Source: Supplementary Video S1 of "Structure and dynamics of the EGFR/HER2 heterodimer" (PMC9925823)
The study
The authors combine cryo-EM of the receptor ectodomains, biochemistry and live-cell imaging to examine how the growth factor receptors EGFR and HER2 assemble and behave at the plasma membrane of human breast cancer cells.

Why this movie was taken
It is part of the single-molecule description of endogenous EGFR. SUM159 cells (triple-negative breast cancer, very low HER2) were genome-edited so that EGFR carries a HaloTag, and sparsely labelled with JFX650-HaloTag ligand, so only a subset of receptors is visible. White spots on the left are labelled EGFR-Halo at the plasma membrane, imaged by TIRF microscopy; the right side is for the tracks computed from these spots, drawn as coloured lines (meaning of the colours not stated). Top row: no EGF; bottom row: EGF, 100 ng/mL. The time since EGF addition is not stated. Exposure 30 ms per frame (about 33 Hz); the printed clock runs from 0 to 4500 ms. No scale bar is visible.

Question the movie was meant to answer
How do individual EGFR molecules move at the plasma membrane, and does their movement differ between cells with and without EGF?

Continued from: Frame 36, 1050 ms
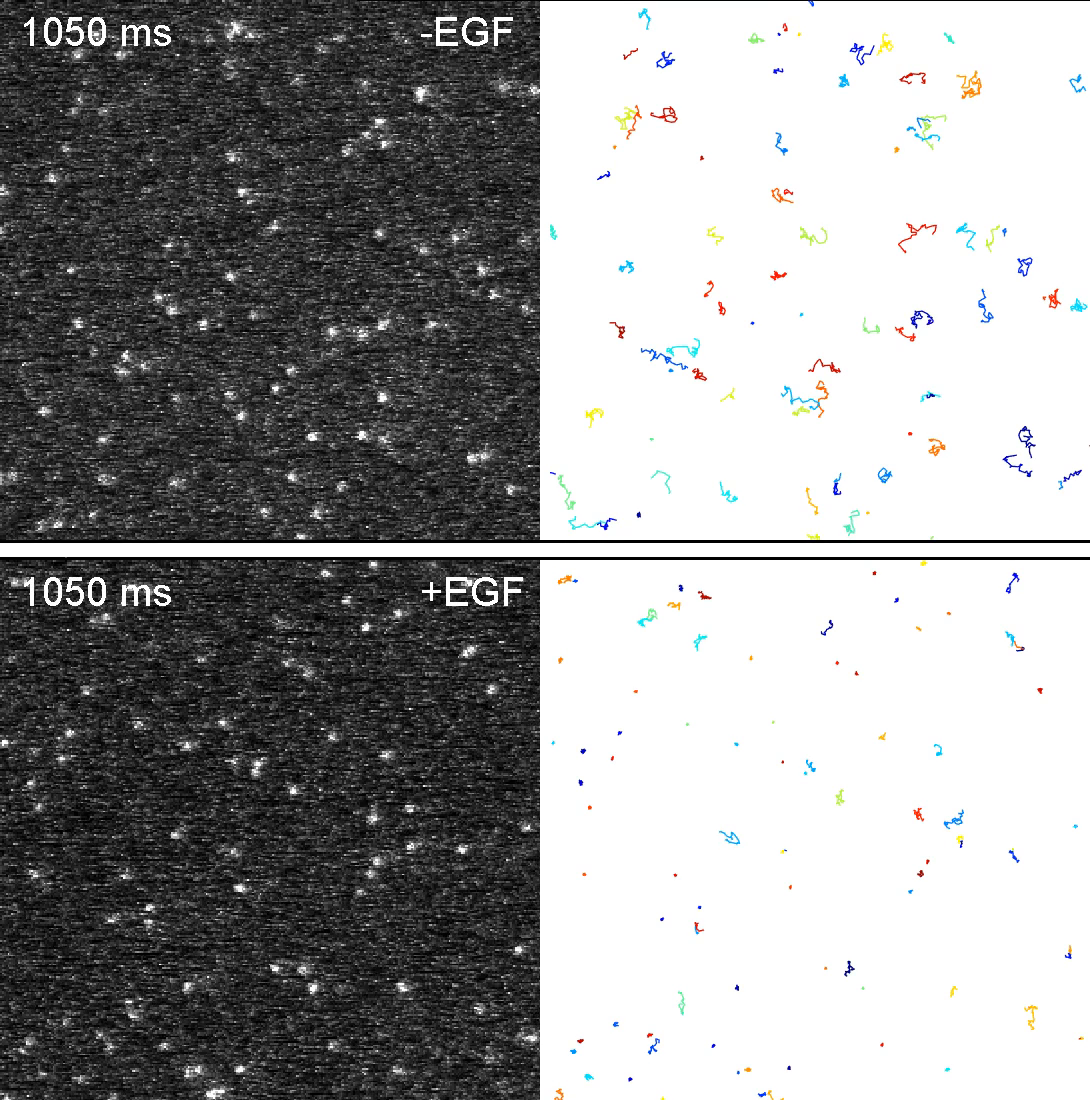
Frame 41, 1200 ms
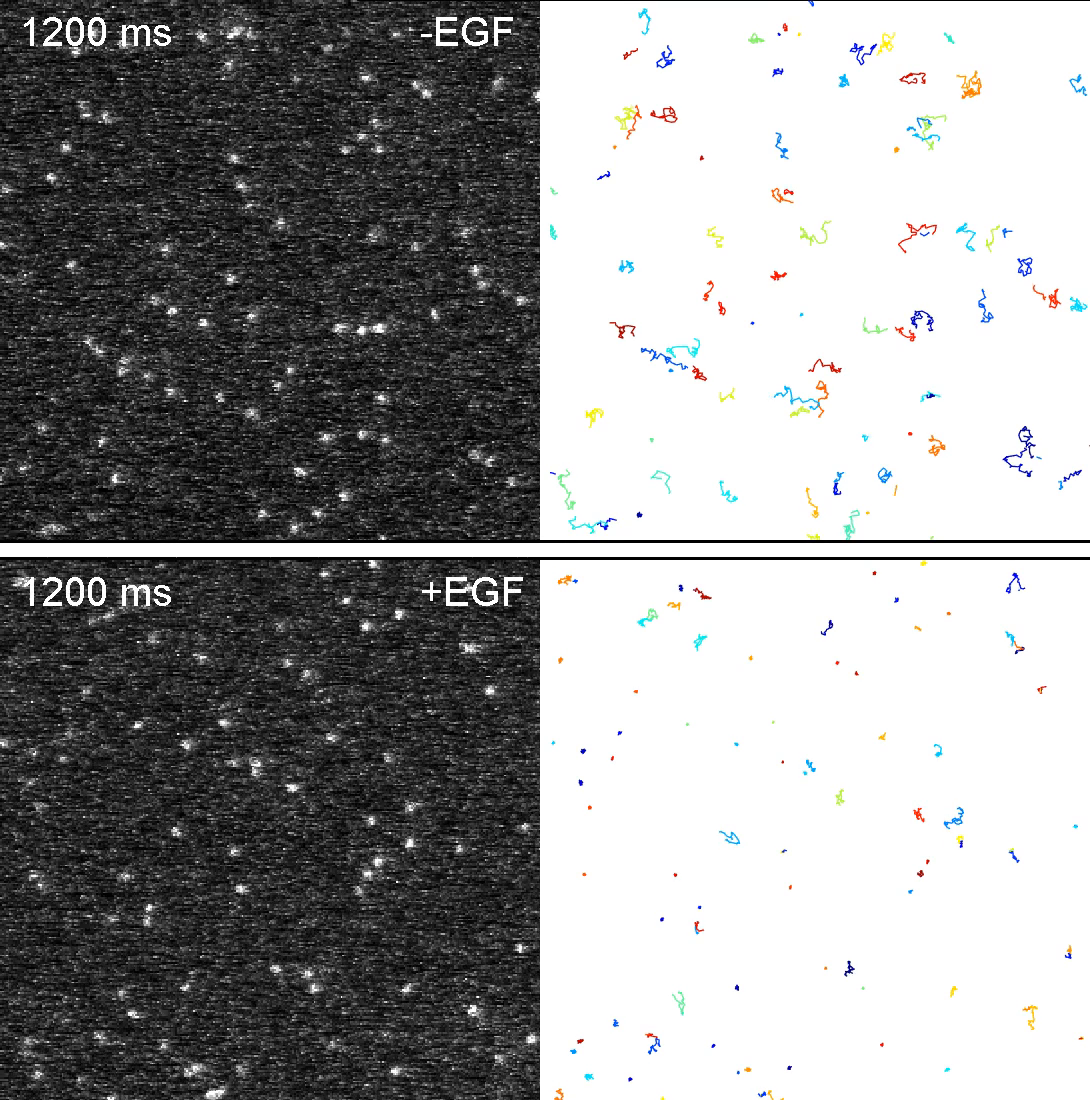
Unstimulated EGFR keeps diffusing, and one receptor now shows that local confinement need not last. Its track had been a compact tangle; over these 150 ms it gains a short outward run toward a neighbour, and the receptor's spot shifts with it. Release from a weak obstacle or corral would look like this, but so would a random walk that happened to take several steps in one direction.

Elsewhere without EGF, one receptor extends its path toward two slower neighbours, and the three form a tighter row. They stay distinguishable and belong to separate tracks, so diffusion is bringing receptors near one another without visible fusion.

With EGF, most receptors, including the short row, still hold position. A few mobile ones add steps: one path bends back into an inverted V, and a receptor previously marked by a dot traces a small hook. Such short displacement suggests looser restraint or local wobble more than clear release.

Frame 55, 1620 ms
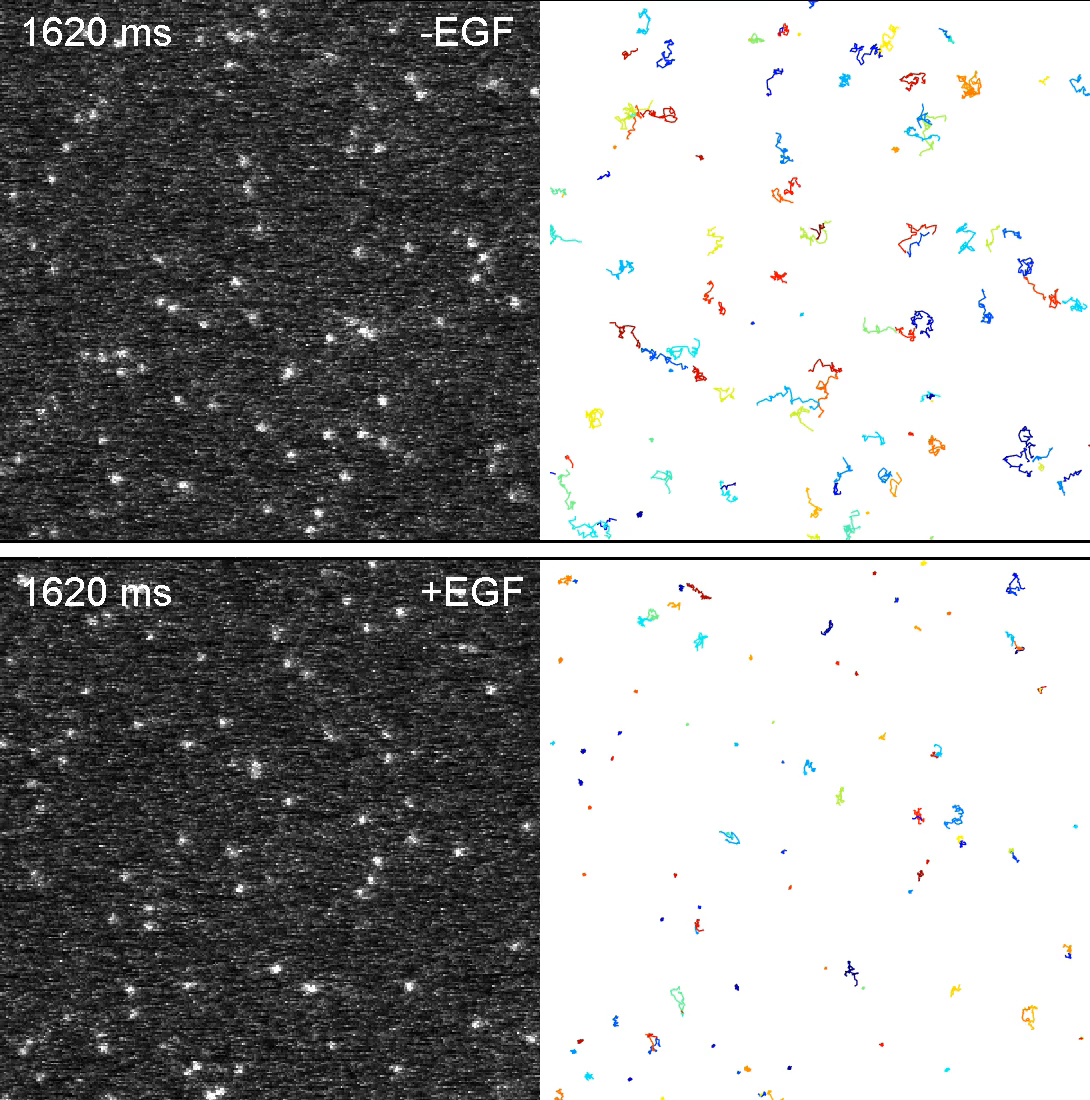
Without EGF, one EGFR molecule now comes to rest beside another that had already stopped. The first had wandered for most of the opening second and has scarcely moved since; the second, still separable at 1200 ms, closes the gap by 1410 ms, and together they form one brighter, elongated spot that holds through 1620 ms. Its two centres stay about one spot width apart, probably 200–300 nm and far more than the size of a receptor dimer. A shared trap, such as a coated pit or a cortical anchor, fits this better than ligand-free pairing; in MCF-7 cells EGFR also switches between mobile and immobile states without ligand (PMC4648588).

The group of three followed up to 870 ms has spread into well-separated receptors, so it was no lasting assembly. The row of three that tightened by 1200 ms now alternates between a line and a crowded patch. Elsewhere, several paths extend into membrane near neighbouring tracks, so many receptors remain free to travel.

With EGF, the dot-like tracks and the short row hardly change over 420 ms. Among the mobile minority, the inverted V and another open path curl into loops, staying local. One receptor drifts a short way to a slow neighbour, and their spots overlap: capture at a shared site, pairing or a chance meeting could explain this.

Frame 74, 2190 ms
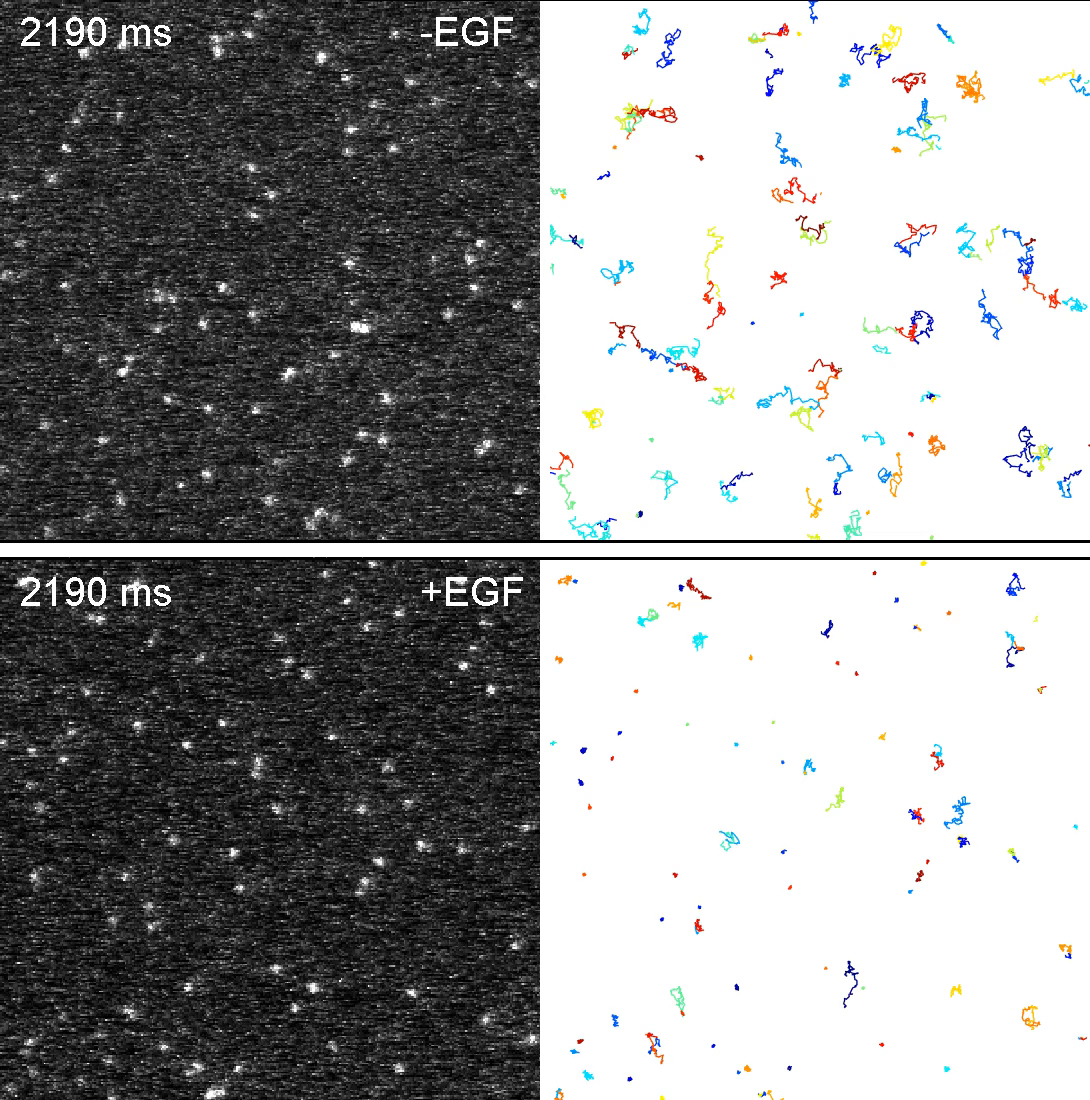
EGFR without EGF switches between moving and resting in both directions. One receptor, fixed since about 0.3 s, begins to move near 1.9 s and drifts away from its site. Two others that had wandered until about 1.8–1.9 s settle and hardly move afterwards. Restraint without ligand is thus reversible for some receptors, as binding to and release from a trap would produce; in MCF-7 cells, too, EGFR passes reversibly between mobile and immobile states (PMC4648588).

Another receptor makes the clearest outward excursion. Its path had stayed compact until 1620 ms; over the next few hundred milliseconds it runs to membrane beside the site just vacated. Loss of a weak restraint could allow this, but a random walk sometimes produces such a run. The bright spot where one receptor had stopped beside another stays fixed, its two centres still about one spot width apart, so both sit in the same small region without being a tight pair.

With EGF, most receptors, including the short row, remain held. Within the mobile minority, one receptor leaves its small tangle along a short outward path, and another site gains a downward branch, so local restraint is not permanent for every stimulated receptor.

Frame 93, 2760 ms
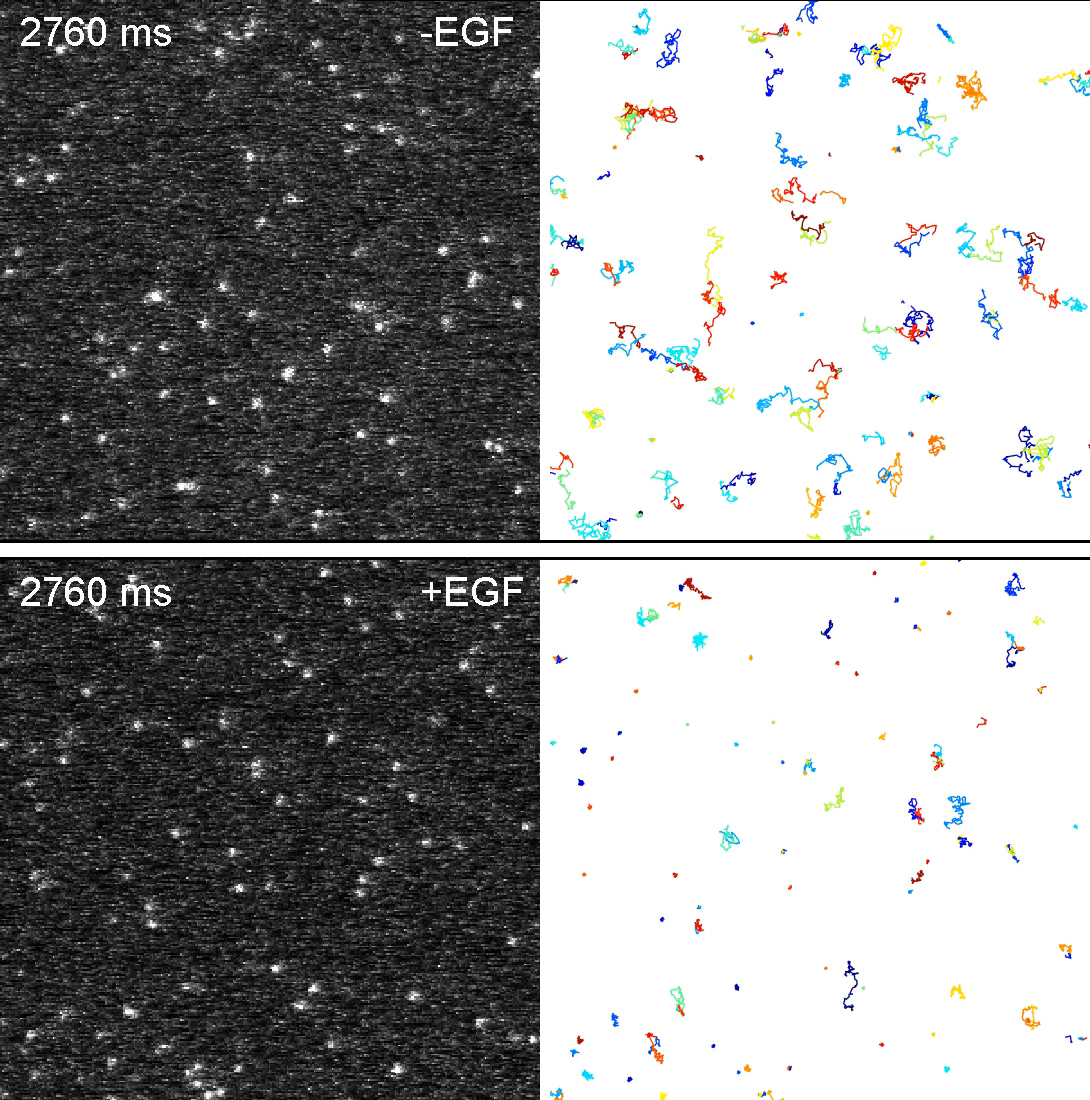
Without EGF, EGFR continues to form and dissolve close groupings, so gathering in one place need not mean stable assembly. The brightest patch at 2190 ms, where the row of three had been crowding, has opened by 2250 ms, and its receptors stay loosely spaced nearby while their tracks tangle further. That fits slow neighbours meeting by diffusion better than a lasting complex. In contrast, the other bright spot persists as two immobile receptors side by side, consistent with a shared trap. The receptor that made the long run and the neighbour it reached, separable at 2190 ms, form one compact bright spot from about 2550 to 2760 ms; weak ligand-free pairing is possible, but overlap does not show it. Elsewhere, one receptor draws a new curved run into open membrane.

With EGF, most receptors, including the short row, remain fixed after 2.7 s, making brief collisions an unlikely cause of their restraint. Mobile receptors mainly thicken existing tangles, so they travel slowly or within small areas. A short open path begins at a previously untracked site, so the mobile minority has not been exhausted, but its origin is unknown.

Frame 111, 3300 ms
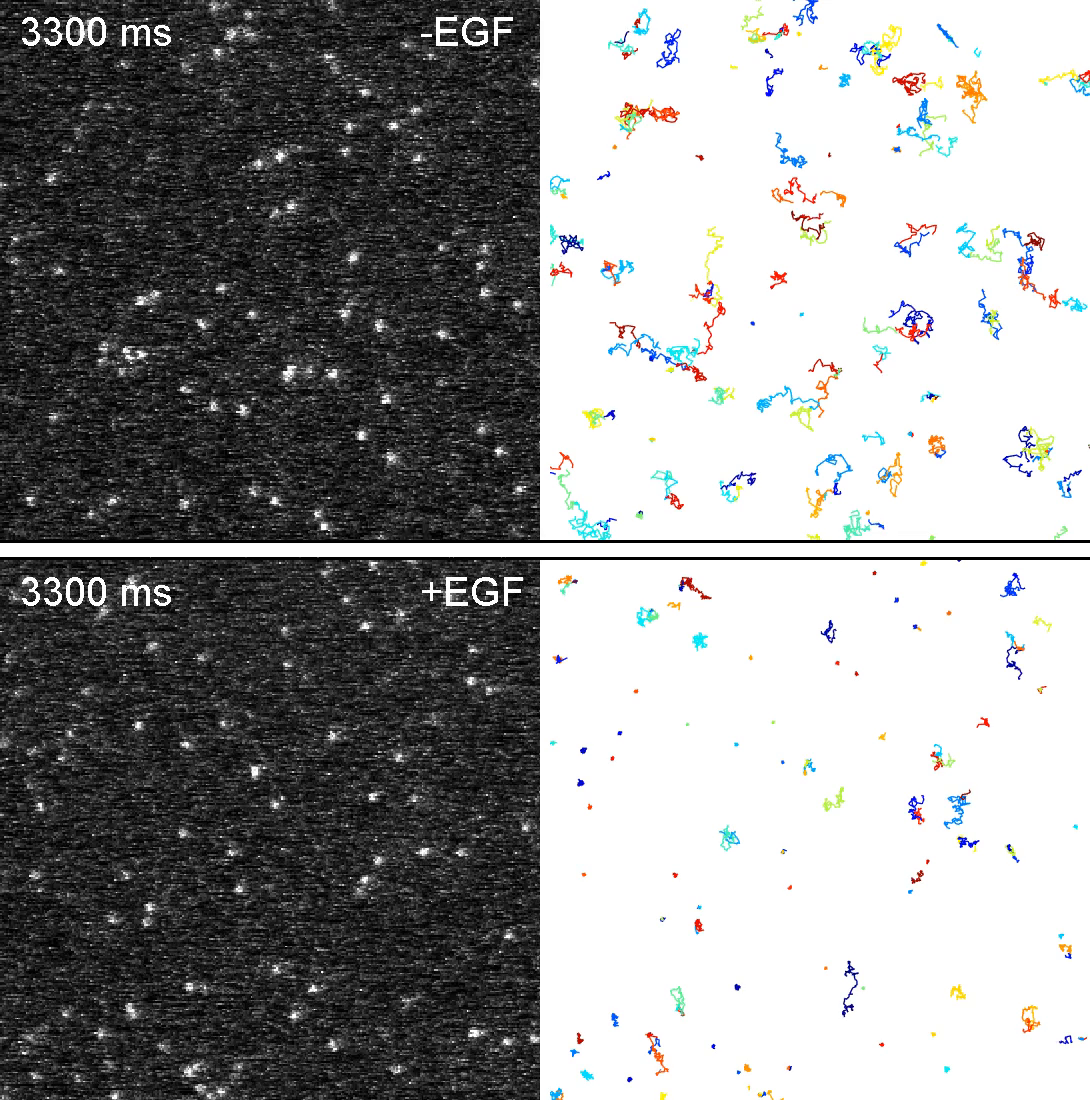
Without EGF, close EGFR neighbours keep joining and parting, which weakens the case that overlap marks lasting dimers. The compact spot present at 2760 ms opens by 2850 ms into two receptors, which stay close but mostly distinguishable through 3300 ms. That fits a brief contact between slow neighbours. A separate loose group next to them has grown from about four labelled receptors near 2 s to five or six, some crowding at 3300 ms. Receptors can therefore gather in one patch of membrane without ligand, although random wandering also makes local numbers rise and fall. The bright spot made of two immobile receptors stays in place; it looks broader at the end because mobile receptors have come alongside. The curved run into open membrane has ended in local turns, as free diffusion or temporary confinement would produce, while another receptor adds a branch outward from a tangled area.

With EGF, most receptors remain held beyond 3 s. The mobile minority still takes small steps: one path curls into an inverted V, another folds into a knot, and short branches appear beside existing tangles. None of this amounts to widespread release.

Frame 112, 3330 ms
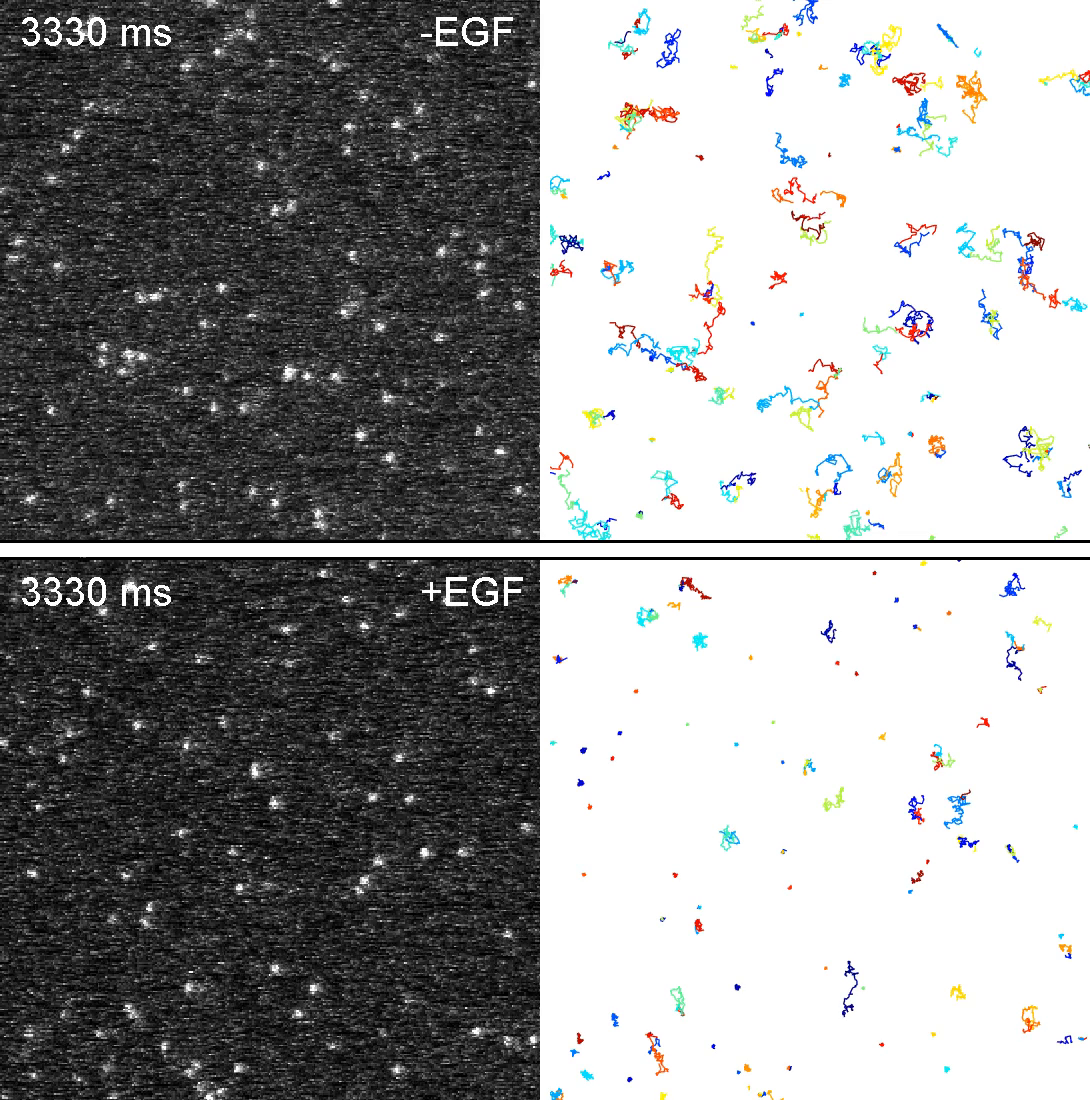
Over a single 30 ms exposure, neither receptor population changes its behaviour, and the tracks hardly grow. A freely diffusing receptor still moves about twice as far in one exposure as a fixed one appears to jitter, so the two conditions already differ as populations; for any single receptor, though, several exposures are needed to tell slow diffusion from noise.

Without EGF, the loose group that had crowded at 3300 ms shows about five distinguishable receptors. Its members are therefore packed side by side near the resolution limit rather than visibly fused. Beside the bright spot of two immobile receptors, a faint neighbour becomes clearer, so the broadening at 3300 ms came from a passing third receptor rather than from the trapped two drifting apart. One receptor of another close pair is missing in this frame; dye blinking or bleaching is as likely as any loss from the membrane.

With EGF, the short row and most isolated receptors stay put, still restrained.

